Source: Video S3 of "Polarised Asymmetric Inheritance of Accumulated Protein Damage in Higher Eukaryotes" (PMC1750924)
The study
The authors express disease-type misfolded proteins (huntingtin exon-1 fragments with an expanded polyglutamine stretch) in cultured mammalian cells. These can collect in an aggresome, an inclusion of aggregated protein at the microtubule organizing center beside the nucleus. They ask how cells carrying such inclusions behave over time, including with respect to the cell cycle.

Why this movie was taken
It is one of the live recordings of aggresome-containing human HEK293 cells. Cells were transiently transfected with HDQ119-EYFP (119 glutamines; green, with aggregated protein appearing as bright compact bodies that can look yellow) and histone H2B-mRFPruby (red, DNA). Expression level can be expected to vary between cells. Single panel; each frame is a confocal projection of 14 planes about 1 µm apart, at 37 °C and 5% CO2. 11 frames, one every 10 min; the printed clock runs from 0 to 6000 s (100 min). No scale bar is visible in the two frames checked.

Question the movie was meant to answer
What happens to a cell that contains an aggresome, to its DNA, and to the aggregated protein during the recording?

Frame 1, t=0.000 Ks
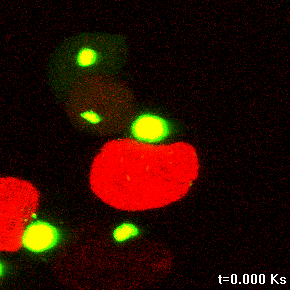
These HEK293 cells carry two reporters: HDQ119-EYFP, a huntingtin fragment whose long polyglutamine tract makes it self-associate, and H2B-mRFPruby, which marks chromatin. In other work, small aggregates of such proteins are carried by dynein along microtubules to the centrosome, where they build up as an aggresome (PMC1896156). The same centrosome must duplicate and organize a spindle if the cell divides, so the movie can test whether a cell with this load dies, stalls or divides, and where the aggregate goes.

The central cell is in interphase: its H2B fills one large, smooth-edged nucleus with no separate condensed chromosomes, although signal saturation could hide early condensation. Nearly all its HDQ119 sits in one compact body in a shallow nuclear indentation, the expected place for an aggresome, which probably presses on the nucleus. Only faint HDQ119 specks are scattered around and over the nucleus, probably small aggregates not yet collected, and little diffuse HDQ119 is visible, suggesting that most has been sequestered. The neighbour at the left edge has a similar juxtanuclear body with brighter specks beside it. Above, a weakly H2B-labelled nucleus overlies one smaller inclusion, and a crescent of diffuse HDQ119 holding another cups that nucleus. This is probably one cell whose aggregation is less complete, because much HDQ119 is still diffuse. The apparent H2B overlap within inclusions is probably bleed-through, not DNA.

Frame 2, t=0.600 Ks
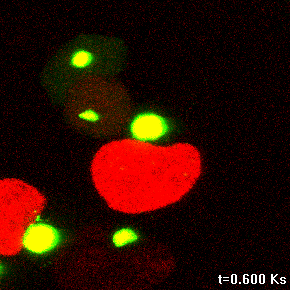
Both strongly H2B-labelled cells are still in interphase, with chromatin filling continuous nuclei and no visible condensation into chromosomes. Their nuclei are pliable: the central one becomes more heart-shaped, with a narrower side opposite its aggresome, and the left one bulges toward it. Cytoskeletal forces or slight rotation of the nuclei could produce this. Each large aggresome stays beside its nucleus at about the same size, as expected if it is held at the centrosome, although the centrosome is unlabelled.

In the left cell, the small HDQ119 specks have rearranged but remain separate from the main body, so no capture is seen. The smaller inclusions above have shifted slightly, and the diffuse HDQ119 pool persists, so soluble protein has not been visibly depleted in 10 min. The inclusion below the central nucleus has moved slightly away from it and may belong to the weakly H2B-labelled cell beneath.

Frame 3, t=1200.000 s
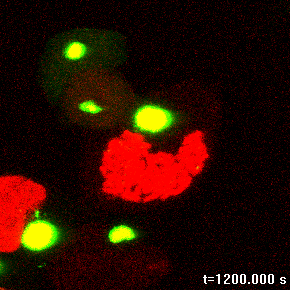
The central cell has entered mitosis with its aggresome intact. Within 10 min its smooth nucleus has become a ragged mass of H2B-labelled chromatin with dark gaps between condensed chromosomes, fitting late prophase or prometaphase. Apoptotic chromatin would more typically collapse into smooth, rounded fragments, which are absent. The lost smooth outline and faint H2B haze beyond the chromosomes suggest nuclear envelope breakdown, but the envelope is unlabelled. The earlier heart shape may therefore already have reflected prophase, hidden by signal saturation.

The chromosomes form a horseshoe open toward the aggresome, with a clear space between. Centrosomal microtubules probably occupy that space as a spindle forms, although the old nuclear indentation may also contribute. HDQ119 stays in one body of similar size, so condensation has not dispersed it.

The left cell, with a comparable aggresome, remains in interphase, so this is not a field-wide response. Its specks still have not merged with the main body.

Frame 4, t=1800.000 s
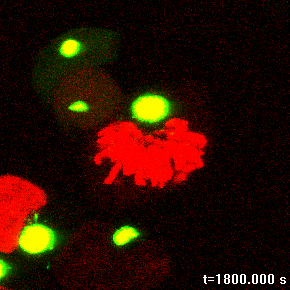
The central cell has advanced to clear prometaphase and still carries its whole aggresome. Individual rod-like chromosome arms now project from the H2B mass with dark gaps between them, which strengthens the case for nuclear envelope breakdown and argues further against apoptosis. There is no tight metaphase plate yet, and 10 min in this state is not evidence of a delay.

Many free arms fan outward, away from the aggresome, while the clear space facing it has narrowed and partly filled with chromatin. Spindle microtubules have probably captured kinetochores and are gathering them inward, while chromokinesins push the arms out from a pole. That pole could lie near the aggresome, but a tilted spindle would project similarly, and neither spindle nor centrosomes are labelled.

HDQ119 remains one body of similar size and has shifted along with the chromosomes, without breaking up or visibly entering them. The left cell stays in interphase, its specks still unmerged, and another inclusion has moved further into view below it.

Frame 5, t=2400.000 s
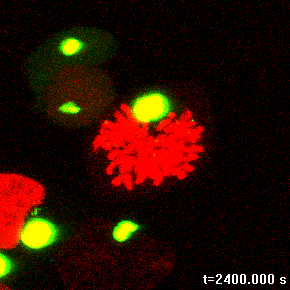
The central cell's spindle is probably gathering its chromosomes into a rosette, a typical prometaphase arrangement that can mature into a metaphase plate. The H2B-labelled arms, which mostly fanned away from the aggresome, now radiate around most of the mass, including on both sides of the aggresome. Such a pattern arises when kinetochores are pulled toward the spindle and arms are pushed outward, viewed nearly along the spindle axis. An early plate seen face-on would look similar in this projection, so my earlier "no tight plate" cannot exclude one.

That view would put the poles above and below the rosette's middle, which weakens my suggestion that a pole lies near the aggresome. HDQ119 remains one large body, now closer to the chromosomes and wedged into the rosette's edge, possibly displacing arms there. No sister separation is visible, and about 20–30 min since entry is not clear evidence of arrest. The left cell remains in interphase, with its specks still unmerged.

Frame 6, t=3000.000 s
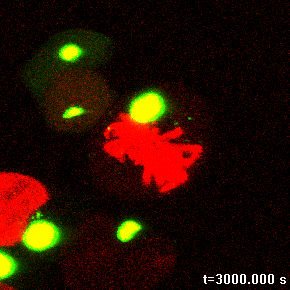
The central cell's chromosomes are probably congressing toward a metaphase plate while its spindle tilts, so that the rosette is now seen more from the side. The H2B mass has narrowed from a broad disc to an oblique, ragged band, with arms projecting from both flanks. This supports the earlier near-end-on view, although true compaction and rotation cannot be separated in a projection. Alignment looks incomplete, because long arms still stick out, and there are no separated sister sets, so anaphase has not begun.

If the band is a forming plate, the unlabelled poles should lie on either side of it. HDQ119 remains one intact body on one flank of the band, toward one end and about as far from the plate's midline as from its centre lengthwise. It is therefore displaced from the expected spindle axis, does not clearly mark a pole and has not blocked this rearrangement. Tiny HDQ119 specks lie on both flanks, brightest on the aggresome's side. They are probably small aggregates in the mitotic cytoplasm; similar specks surrounded the nucleus before mitosis, so they are not evidence of shedding.

The left cell is still in interphase.

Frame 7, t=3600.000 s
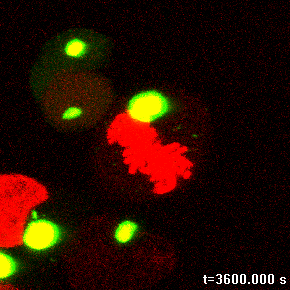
The central cell is bringing its chromosomes into a metaphase plate, so the large aggresome has not prevented congression. The H2B band is narrower, and the long arms that stuck out from both flanks have drawn in to a short fringe. Balanced pulling on paired kinetochores probably centres the chromosomes while chromokinesins push the arms toward the equator, though further spindle rotation may add to the narrowing. The band is still thick and uneven, so alignment is probably not finished. No gap divides it into sister sets, and 40–50 min since mitotic entry does not establish an arrest.

HDQ119 remains one intact body on one flank of the band, near one end. Its centre is displaced sideways from the expected spindle axis by about as much as it is from the plate's midline, so it probably does not sit at a pole, and any close link to a centrosome has probably been loosened; a tilted spindle could still mislead. HDQ119 specks on both flanks have moved, but none is seen joining it.

The left cell remains in interphase. Its specks now form one compact clump close to its aggresome, no nearer than before, so fusion is not clear.

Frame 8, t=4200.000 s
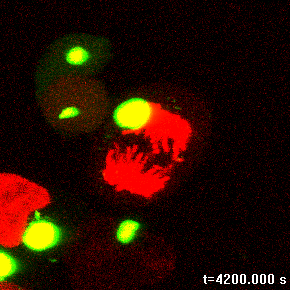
The central cell has entered anaphase: its sister chromatids have separated into two H2B-labelled sets that lie either side of the former plate. Their arms trail into the gap, as expected when kinetochores lead toward opposite poles. The spindle checkpoint has therefore probably been satisfied, allowing APC/C to trigger securin destruction and separase to cut cohesin. Anaphase began about 40–60 min after mitotic entry, so the aggresome has not imposed a lasting arrest. At one side of the gap, opposing arms nearly meet; they are probably long trailing arms, though a bridge cannot be excluded.

HDQ119 has not split with the chromosomes. The aggresome remains one body of similar size, against one end of the upper set, on the flank it occupied before. That favours inheritance by one daughter, but the cell has not divided yet. Faint HDQ119 specks lie near both sets, so small aggregates may be shared. The left cell remains in interphase.

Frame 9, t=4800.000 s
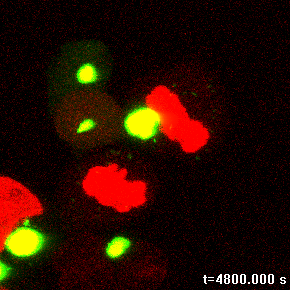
The central cell has moved into late anaphase or early telophase, with its two sister genomes fully apart, and its cytoplasm has been pinched in two. The H2B-labelled sets are much farther from each other and their trailing arms have drawn in to leave compact masses, probably through kinetochore pulling followed by spindle elongation and chromosome packing. No H2B strand crosses the gap, so the near-contact seen earlier was probably long arms rather than a lasting bridge. The faint H2B haze that filled one continuous cell outline 10 min ago now forms two rounded bodies with a dark cleft between them. The cleavage furrow has therefore probably ingressed deeply, as a contracting actomyosin ring would do, although a thin midbody link would not show. Smooth daughter nuclei have not formed.

HDQ119 remains in one large body, now against the inner face of the upper set and on that daughter's side of the cleft. The spindle pole should lie on that set's opposite side, which strengthens the case that the aggresome is not travelling with a centrosome. Faint HDQ119 specks lie around the upper set and along the lower body's margin, so small aggregates are probably being partitioned to both sides. The left cell remains in interphase.

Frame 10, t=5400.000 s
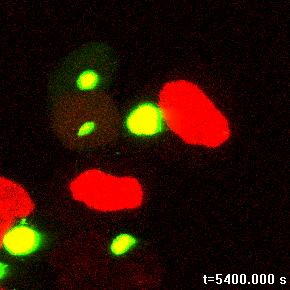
The central cell is leaving mitosis and rebuilding two daughter nuclei. The ragged H2B masses have become smooth-edged within 10 min, and the upper one covers about half as much area again. Mitotic phosphorylation is probably being reversed as Cdk1 activity falls, so that nuclear envelopes re-form and import lets chromatin expand. Dark pixels now show within the upper nucleus's H2B, consistent with decondensation. Neither nucleus has fragmented, and no H2B strand joins them. From entry to exit, mitosis took about 60–80 min, so the aggresome did not prevent its completion. Each nucleus lies in its own faintly H2B-labelled cell body with a dimmer zone between them, which fits a completed furrow, but final abscission cannot be seen.

HDQ119 remains in one body of similar size beside the upper nucleus, facing its sister, which strongly favours inheritance by one daughter. The lower nucleus has no comparable body; the inclusion below it was already separate before mitosis and probably belongs to the weakly labelled cell. Fewer bright HDQ119 specks are visible, mostly at the lower daughter's margin. Capture by the aggresome was not seen, and the rest may have become too dim to detect. The left cell remains in interphase.

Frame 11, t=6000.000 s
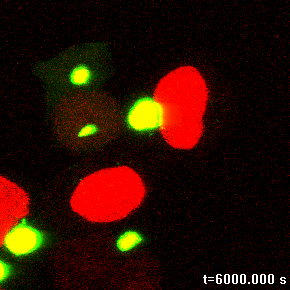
Both daughters have returned to an early-G1-like state, one with the aggresome and one without a comparable inclusion. The lower H2B mass has filled out by about a third from a dented bar into a smooth oval nucleus, as expected when import and chromatin decondensation expand a re-formed nucleus, though flattening or rotation could add to its area. The two nuclei now cover nearly the same area. The upper nucleus has turned and become bean-shaped, with the aggresome set into its concave side. The stiff inclusion probably indents the nucleus as the cell respreads, restoring the juxtanuclear arrangement seen before mitosis; whether it has rejoined a centrosome cannot be told.

HDQ119 therefore passed through division as one body of similar size, without dissolving or splitting, and almost certainly went to one daughter. Faint specks beside both nuclei, including a small cluster at the lower one, suggest that its inheritance is probably not entirely aggregate-free. The H2B haze is fading and stays in two separate bodies, so the cytoplasm appears divided, but abscission and the daughters' later fate remain unproven. The left cell stayed in interphase throughout, so carrying an aggresome neither prevented division here nor caused visible death within 100 min.

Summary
HDQ119 self-associates through its polyglutamine tract. In other work, dynein gathers such aggregates at the centrosome to form an aggresome (PMC1896156). The central HEK293 cell starts with one large HDQ119 body in a dent of its interphase nucleus and faint specks nearby (0 s). Its chromatin condenses between 600 and 1200 s, when H2B haze also spreads into the cytoplasm, and individual chromosome arms are clear by 1800 s. The spindle, unlabelled here, probably gathers the chromosomes into a rosette (2400 s) and then an increasingly compact plate (3000–3600 s). Sister sets have separated by 4200 s, as expected once the checkpoint is satisfied and separase cuts cohesin. By 4800 s they are far apart and the haze has split into two bodies across a dark cleft. They become smooth-edged by 5400 s and form two rounded nuclei by 6000 s. From entry to exit, mitosis takes about 60–80 min.

The HDQ119 body neither disperses nor splits. It lies on one flank of the forming plate near its end, then beside one sister set, and finally indents that daughter's nucleus. The aggresome-bearing left cell stays in interphase.

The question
For this cell the movie gives a largely clear answer. An aggresome-containing cell completes mitosis, its DNA separates into two sets without visible bridges or fragmentation (1200–4800 s), its cytoplasm is cleaved (4800 s) and two nuclei re-form (5400–6000 s). The aggregate stays as one body and ends in one daughter, while the other has no comparable inclusion.

The answer is partial in three respects. Cleavage is inferred from the H2B haze, and final abscission is not shown. Faint specks mean the second daughter is probably not aggregate-free. One division cannot show whether the inheriting side is chosen or random, or how the daughters fare later. Mitosis is not obviously slowed: entry to anaphase takes 40–60 min here and 30–50 min in the study's HEK293 cell with only diffuse HDQ119, but these are single cells.

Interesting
1. The aggresome lies on the forming plate's flank, off the expected spindle axis (3000–3600 s), then on the inner face of one sister set (4800 s), away from the expected pole. In the study's other HEK293 aggresome recording it likewise lies by the plate's end and then on the inner side of one set. It has probably lost its link to the centrosomes, so its inheritance may depend on position rather than pole attachment. Confidence is moderate; image labelled centrin and tubulin in three dimensions.

2. Small HDQ119 specks surround the nucleus before mitosis, lie on both flanks of the plate, and end beside both daughter nuclei. Small aggregates are probably shared while the large body is not. Confidence is moderate that both sides receive some but low for the shares, because the specks are dim; track them with faster, more sensitive imaging and measure each daughter's load.

3. In the upper, weakly H2B-labelled cell, a spindle-shaped inclusion stays within the nuclear outline throughout, while a rounder one lies in a crescent of diffuse HDQ119 outside, whose brightness hardly changes in 100 min. Diffuse HDQ119 also shows within the nuclear outline. This is probably one cell with nuclear and cytoplasmic inclusions that assemble differently, but projection could overlay them. Confidence is low; check single planes with a lamin label, and use FRAP to compare exchange.

